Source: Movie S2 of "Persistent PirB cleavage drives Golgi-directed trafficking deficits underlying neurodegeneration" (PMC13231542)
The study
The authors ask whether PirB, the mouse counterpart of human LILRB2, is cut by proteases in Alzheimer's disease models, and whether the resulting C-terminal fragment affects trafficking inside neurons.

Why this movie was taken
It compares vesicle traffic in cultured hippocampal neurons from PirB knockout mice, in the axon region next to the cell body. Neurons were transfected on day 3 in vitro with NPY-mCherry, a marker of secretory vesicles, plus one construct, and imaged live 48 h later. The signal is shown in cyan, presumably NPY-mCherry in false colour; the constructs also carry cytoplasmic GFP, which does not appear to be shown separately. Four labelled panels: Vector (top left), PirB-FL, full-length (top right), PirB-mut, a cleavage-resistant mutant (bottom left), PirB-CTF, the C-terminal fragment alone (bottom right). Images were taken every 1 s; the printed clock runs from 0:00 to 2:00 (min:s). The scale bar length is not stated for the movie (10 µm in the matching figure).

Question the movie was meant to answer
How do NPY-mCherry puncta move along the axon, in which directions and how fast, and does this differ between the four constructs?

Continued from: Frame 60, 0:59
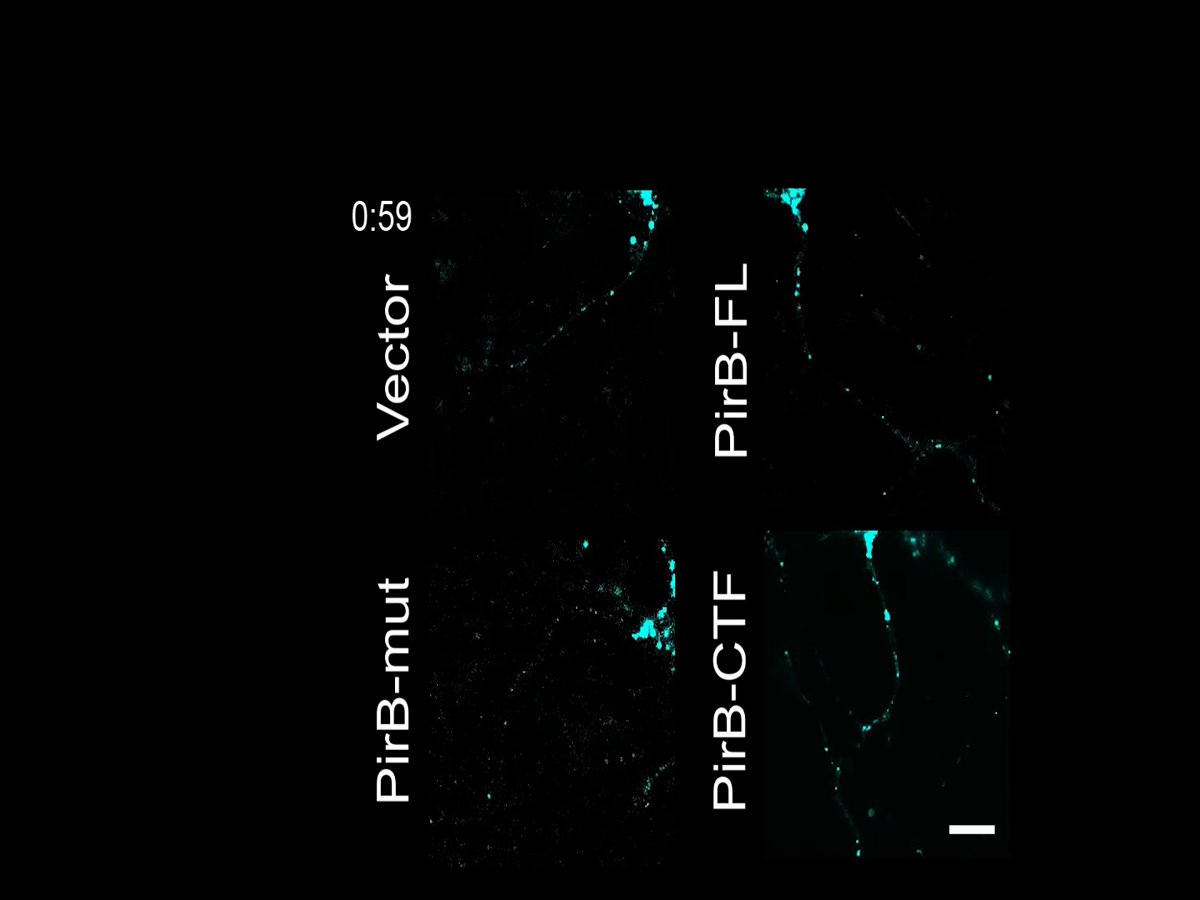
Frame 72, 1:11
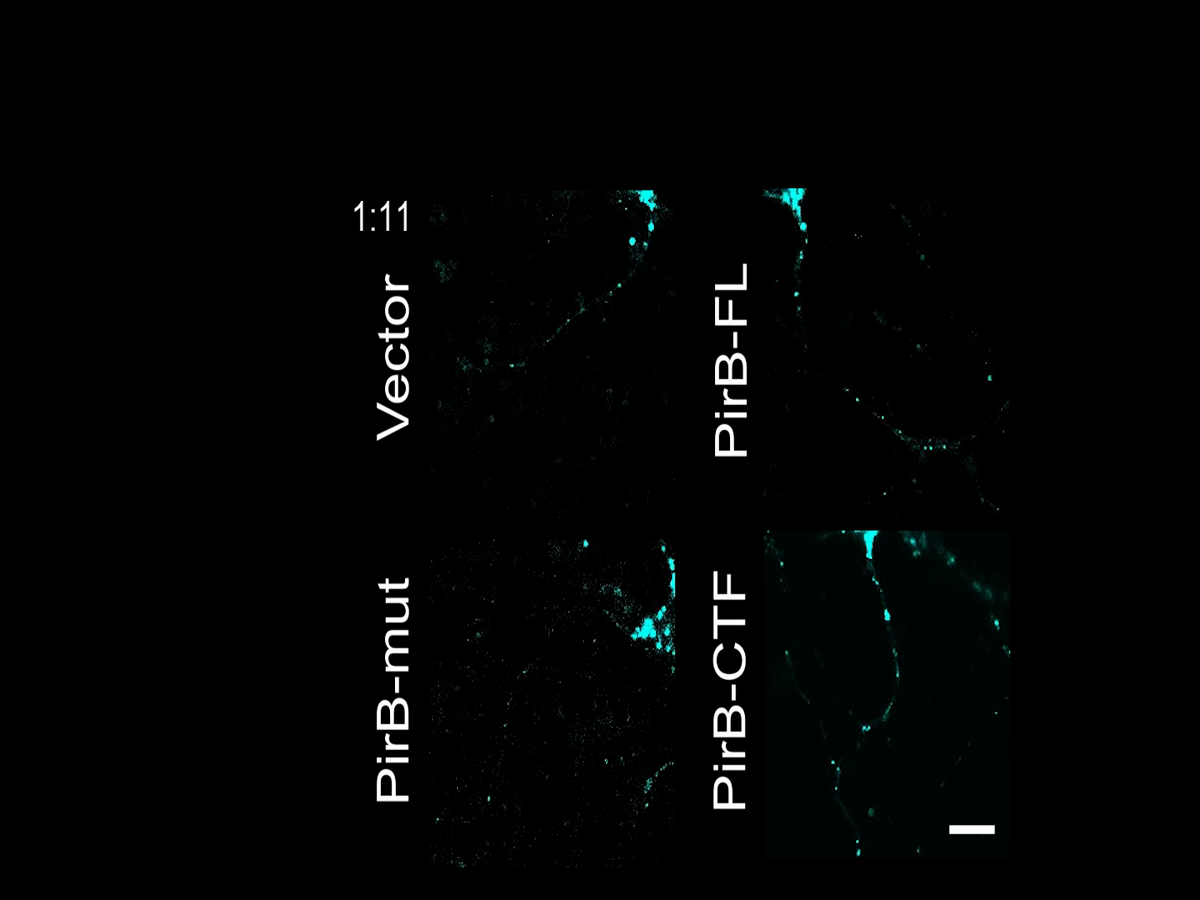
One PirB-FL vesicle now makes an unbroken outward run while the vector neuron keeps returning cargo. The vesicle that reached the bend rounds it and passes a parked vesicle beyond it at about 1:09; it can be followed second by second at about 1.2 µm/s if the bar is 10 µm, so this is very likely one kinesin run. Nearer the soma the group thins because its returning vesicles move on toward the cell body, one completing the journey by about 1:07.

In the vector axon the leading vesicle gains another quarter of a scale bar and parks at about 1:05. A vesicle from further out runs inward by about two-thirds of a bar at roughly 0.8 µm/s, and the distal one still holds.

The PirB-mut vesicle has been parked for about 47 s. Its soma-ward neighbour hops outward by about a quarter of a bar at 1:07–1:10, and the distal vesicle, fixed until about 1:05, begins to slip outward.

The PirB-CTF clumps near the soma and at the bend reach 71 s in place, and the relocated one has not moved since 0:53. Weaker cargo soma-ward of the bend drifts inward. The vesicle in the joining neurite moves about a third of a bar toward paused cargo at the junction, so motors still work there; whether that neurite expresses the fragment is unknown.

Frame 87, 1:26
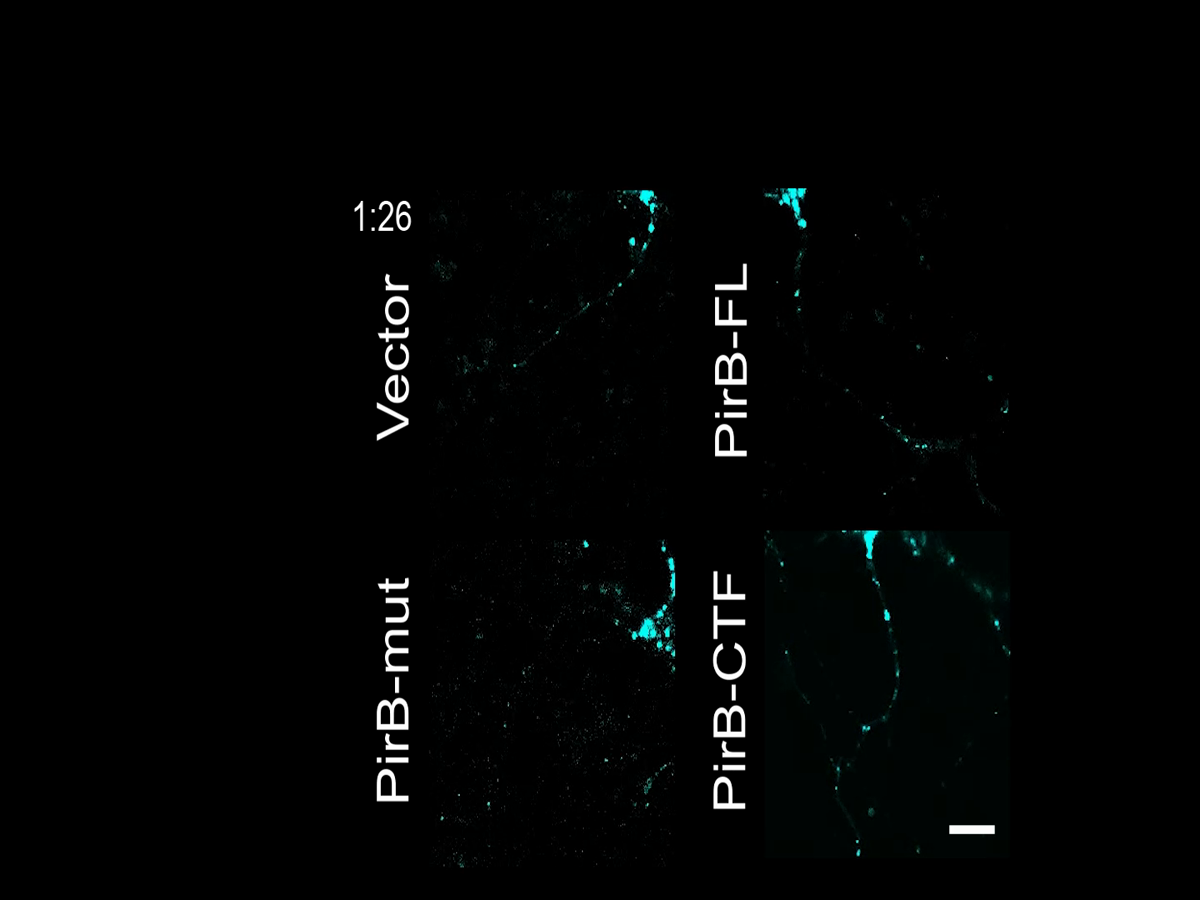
Outward and inward traffic meet before the PirB-FL branches. The vesicle that rounded the bend keeps running outward, passes the stationary vesicle before the branches at about 1:18 and nears the cargo gathered there by 1:26, more than three scale bars beyond the bend. That confirms a long kinesin-type run at about 1 µm/s if the bar is 10 µm. The gathered vesicles, which had been creeping inward, shift another third of a bar or so toward the soma.

In the vector axon a middle vesicle pauses until 1:15, then moves half a bar inward in about 10 s, roughly 0.5 µm/s, while the distal one barely changes.

In the PirB-mut axon the vesicle parked since 0:24 stays at the same place. The distal vesicle slips outward by about a fifth of a bar by 1:20 and settles, too slowly for a typical motor run; movement on a loose tether is possible.

The PirB-CTF clumps near the soma and at the bend reach 86 s in place. Weaker cargo soma-ward of the bend streams inward, not outward. At the junction beyond the bend, the vesicle from the joining neurite arrives at about 1:17, and about 3 s later a similar vesicle leaves along the axon toward the bend. It may be the same one, returning toward the soma past stalled cargo.

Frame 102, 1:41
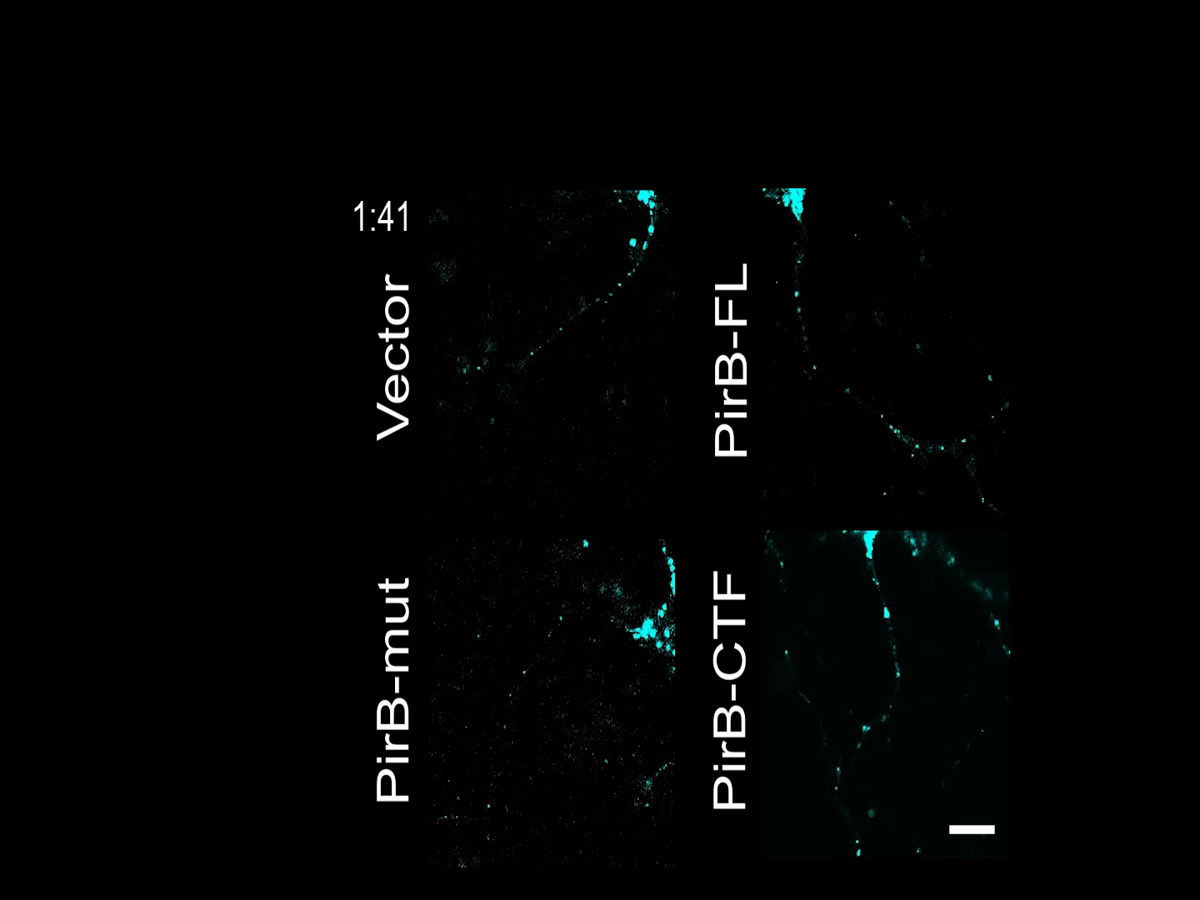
Even a long-parked vesicle can re-engage its motors, as the vector neuron now shows. Its distal vesicle, nearly fixed for about 85 s, starts toward the soma at about 1:26 and moves inward by about half a scale bar by 1:41, roughly 0.3–0.4 µm/s if the bar is 10 µm. The brightest vesicle nearer the soma stays parked, so this is probably an individual dynein-led run rather than drift.

In the PirB-FL axon a vesicle leaves the near-soma group outward at about 1:28, approaches the bend by 1:36 and rounds it by 1:41, about 1 µm/s, consistent with another kinesin run. The group before the branches spreads, mainly toward the soma.

In the PirB-mut axon the parked vesicle and the distal one both remain in place, though the distal one is fainter. Nearer the soma a vesicle runs outward from about 1:29, covering one bar by 1:41 at about 0.8 µm/s, so outward delivery works here too.

The PirB-CTF clumps near the soma and at the bend reach 101 s in place. The vesicle that left the junction advances about half a bar further toward the bend, slowing as it comes. The vector vesicle's late restart warns against calling the clumps permanently tethered.

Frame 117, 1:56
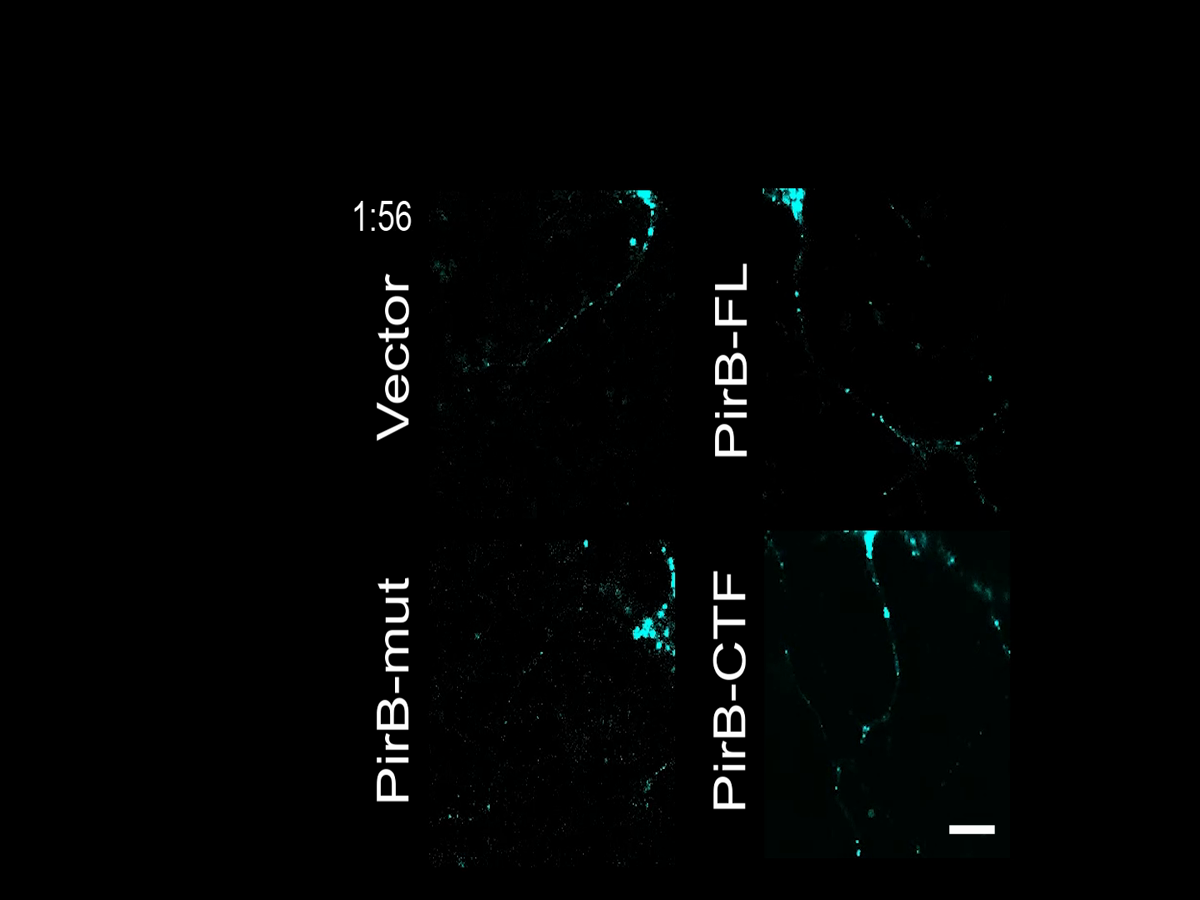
Outward runs now join the inward creep. In the vector neuron the distal vesicle that restarted gains roughly another half scale bar toward the soma, about 0.3 µm/s if the bar is 10 µm, and the vesicle ahead of it also moves inward by about a third of a bar, while the brightest one nearer the soma stays parked. From about 1:47 a vesicle leaves the soma side and runs outward through these returning vesicles at more than 1 µm/s, probably on kinesin.

In the PirB-FL axon the outward vesicle reaches the parked one past the bend at about 1:52 and stops there, so that punctum brightens. The group before the branches spreads by over half a bar toward the soma, another vesicle runs out into the lower branch, and the two puncta nearest the soma hold.

In the PirB-mut axon the outward vesicle slows and stops at about 1:54, about half a bar soma-ward of a long-stationary one. The stationary one only dims, so no fast return is needed to explain the new punctum.

The PirB-CTF clumps near the soma and at the bend reach 116 s in place. The bend clump appears to extend because the vesicle returning from the junction comes up against its far side, joining stalled cargo.

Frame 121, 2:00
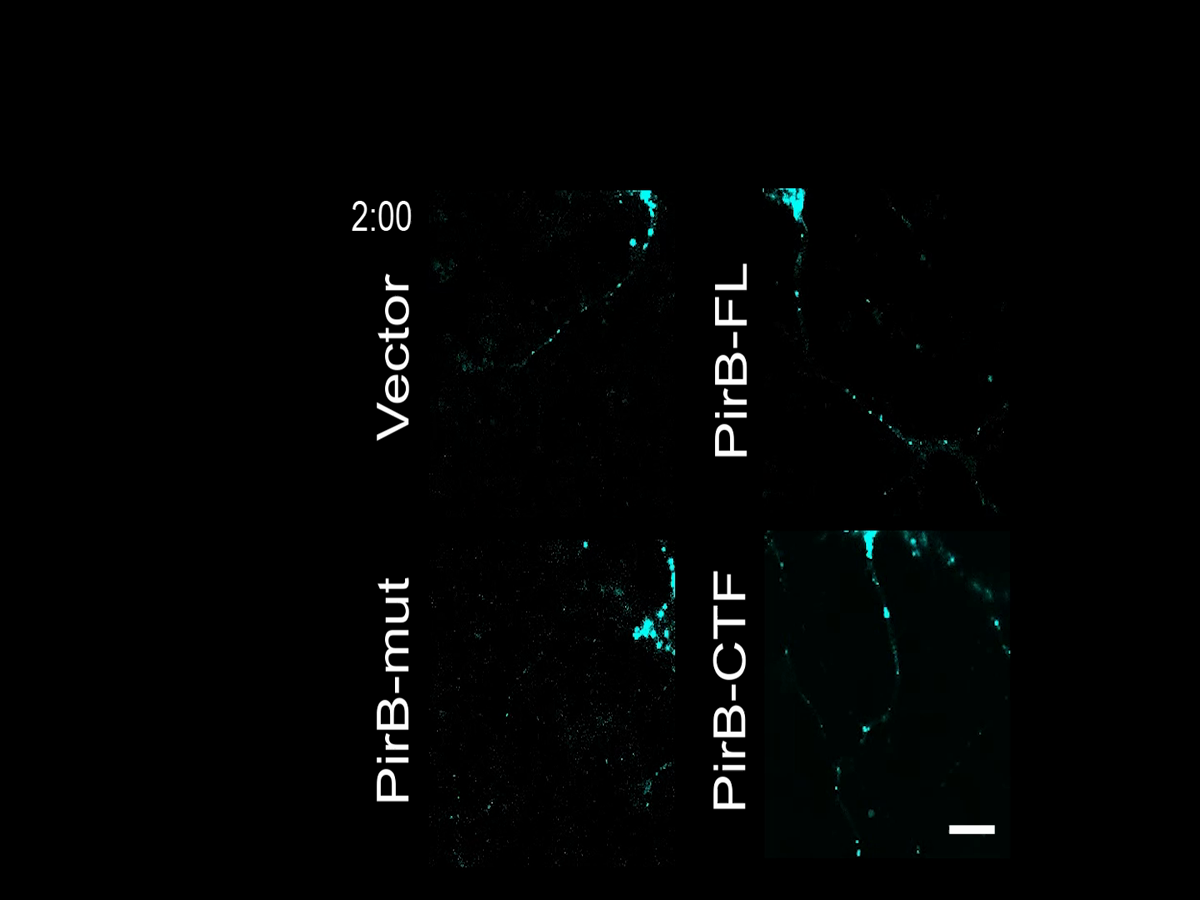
Bidirectional, intermittent transport continues in the last 4 s. In the PirB-FL axon the brightened punctum past the bend stretches at 1:59 and resolves into two by 2:00: the vesicle that had stopped beside parked cargo is probably moving outward again. Beyond the branch point another shifts about a quarter of a scale bar toward the soma. In the vector axon the outward vesicle covers about another bar, roughly 2 µm/s if the bar is 10 µm, heading for the restarted vesicle, which has nearly stopped. Fast outward and slow inward cargo thus share this axon too.

In the PirB-mut axon the vesicle parked since 0:24 moves off toward the soma, by about a quarter of a bar since 1:55, or 0.5 µm/s, consistent with dynein re-engaging after a pause of about a minute and a half. The vesicle that stopped at 1:54 dims in place.

The PirB-CTF clumps near the soma and at the bend hold to the end; the one at the bend becomes compact as the returning vesicle merges with it. Their 2 min stall fits a fragment that impairs transport, but cargo clumping or cell-to-cell variation could explain it; kymographs from many axons are needed.

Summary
Each neuron exports neuropeptide cargo from its soma in secretory vesicles. Fast outward runs (kinesin), slow returns (dynein) and long pauses shape the cargo's distribution; these motor assignments come from other work. In the vector axon a bright vesicle crept soma-ward from about 0:10 and parked at 1:05. A distal one, nearly fixed for about 85 s, started inward at 1:26 and slowed to a near stop by about 1:55, and a vesicle ran outward from 1:47.

The PirB-FL neuron moved most cargo. Outward vesicles set off near the soma at 0:02, at about 0:34–0:48 and at 1:28; the first crossed the whole axon into a branch. A pair near the bend meanwhile returned to the soma by about 1:20. Puncta near the soma and before the branches occupy almost the same sites throughout.

A PirB-mut vesicle moved inward until 0:24, parked for about 90 s and moved off inward at 1:55; another ran outward at 1:29–1:54. In the PirB-CTF axon the clumps near the soma, at the bend and beyond it stayed in place for all 2 min. However, a bright clump between soma and bend crept inward by just over half a scale bar by 0:53, and smaller vesicles also moved inward.

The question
The movie answers this partly. In vector, PirB-FL and PirB-mut axons vesicles move both ways: inward mostly at about 0.3–0.5 µm/s, outward at about 1–2 µm/s, if the bar is 10 µm. Every sixth image repeats the one before, so motion is sampled slightly more coarsely than the clock suggests. PirB-CTF differs most. Most of its axonal signal, roughly three-quarters, stays in place, against about half in the other three axons. Its clump creeps at about 0.1 µm/s, other vesicles reach the usual inward speeds, and the main axon shows only short, faint outward excursions. This fits impaired transport by the fragment, most visibly outward, but not a complete block. However, the movie shows one neuron per construct, and in the authors' companion NPY movie (Movie S4) one control axon holds equally persistent puncta. Bright clumps also weigh heavily in such a measure, and faint cargo may be missed. It cannot establish effect size, direction bias or cause.

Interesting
1. PirB-FL puncta occupy the same sites at 0:00, 0:28, 0:59, 1:26 and 2:00 while other vesicles run past or stop beside them. These could be capture sites, perhaps at forming presynapses, or individual stalled vesicles. Confidence is high for the sites, low for their nature. Test with synaptophysin or bassoon co-imaging, and photobleaching to see whether new vesicles refill them.

2. Parking is reversible in vector (restart at 1:26) and PirB-mut (restart at 1:55), so PirB-CTF could lengthen pauses or reduce outward departures rather than disable motors. Confidence is high for the restarts, low for this idea. Test with recordings over 10 min, comparing pause durations, run speeds, directions and restart rates across many axons.

3. In the PirB-CTF field a vesicle reaches the junction beyond the bend from a joining neurite at 1:17. A similar one then leaves toward the soma and merges with the stalled bend clump at about 1:58. Stalled clumps may thus grow by collecting returning cargo, and could be vesicle clusters or degradative organelles, since mCherry tolerates acid. The arrival is clear; the rest is a guess. Test with LAMP1 and chromogranin staining, correlative electron microscopy, and mitochondrial or lysosomal tracking to see whether any slowing is cargo-specific.

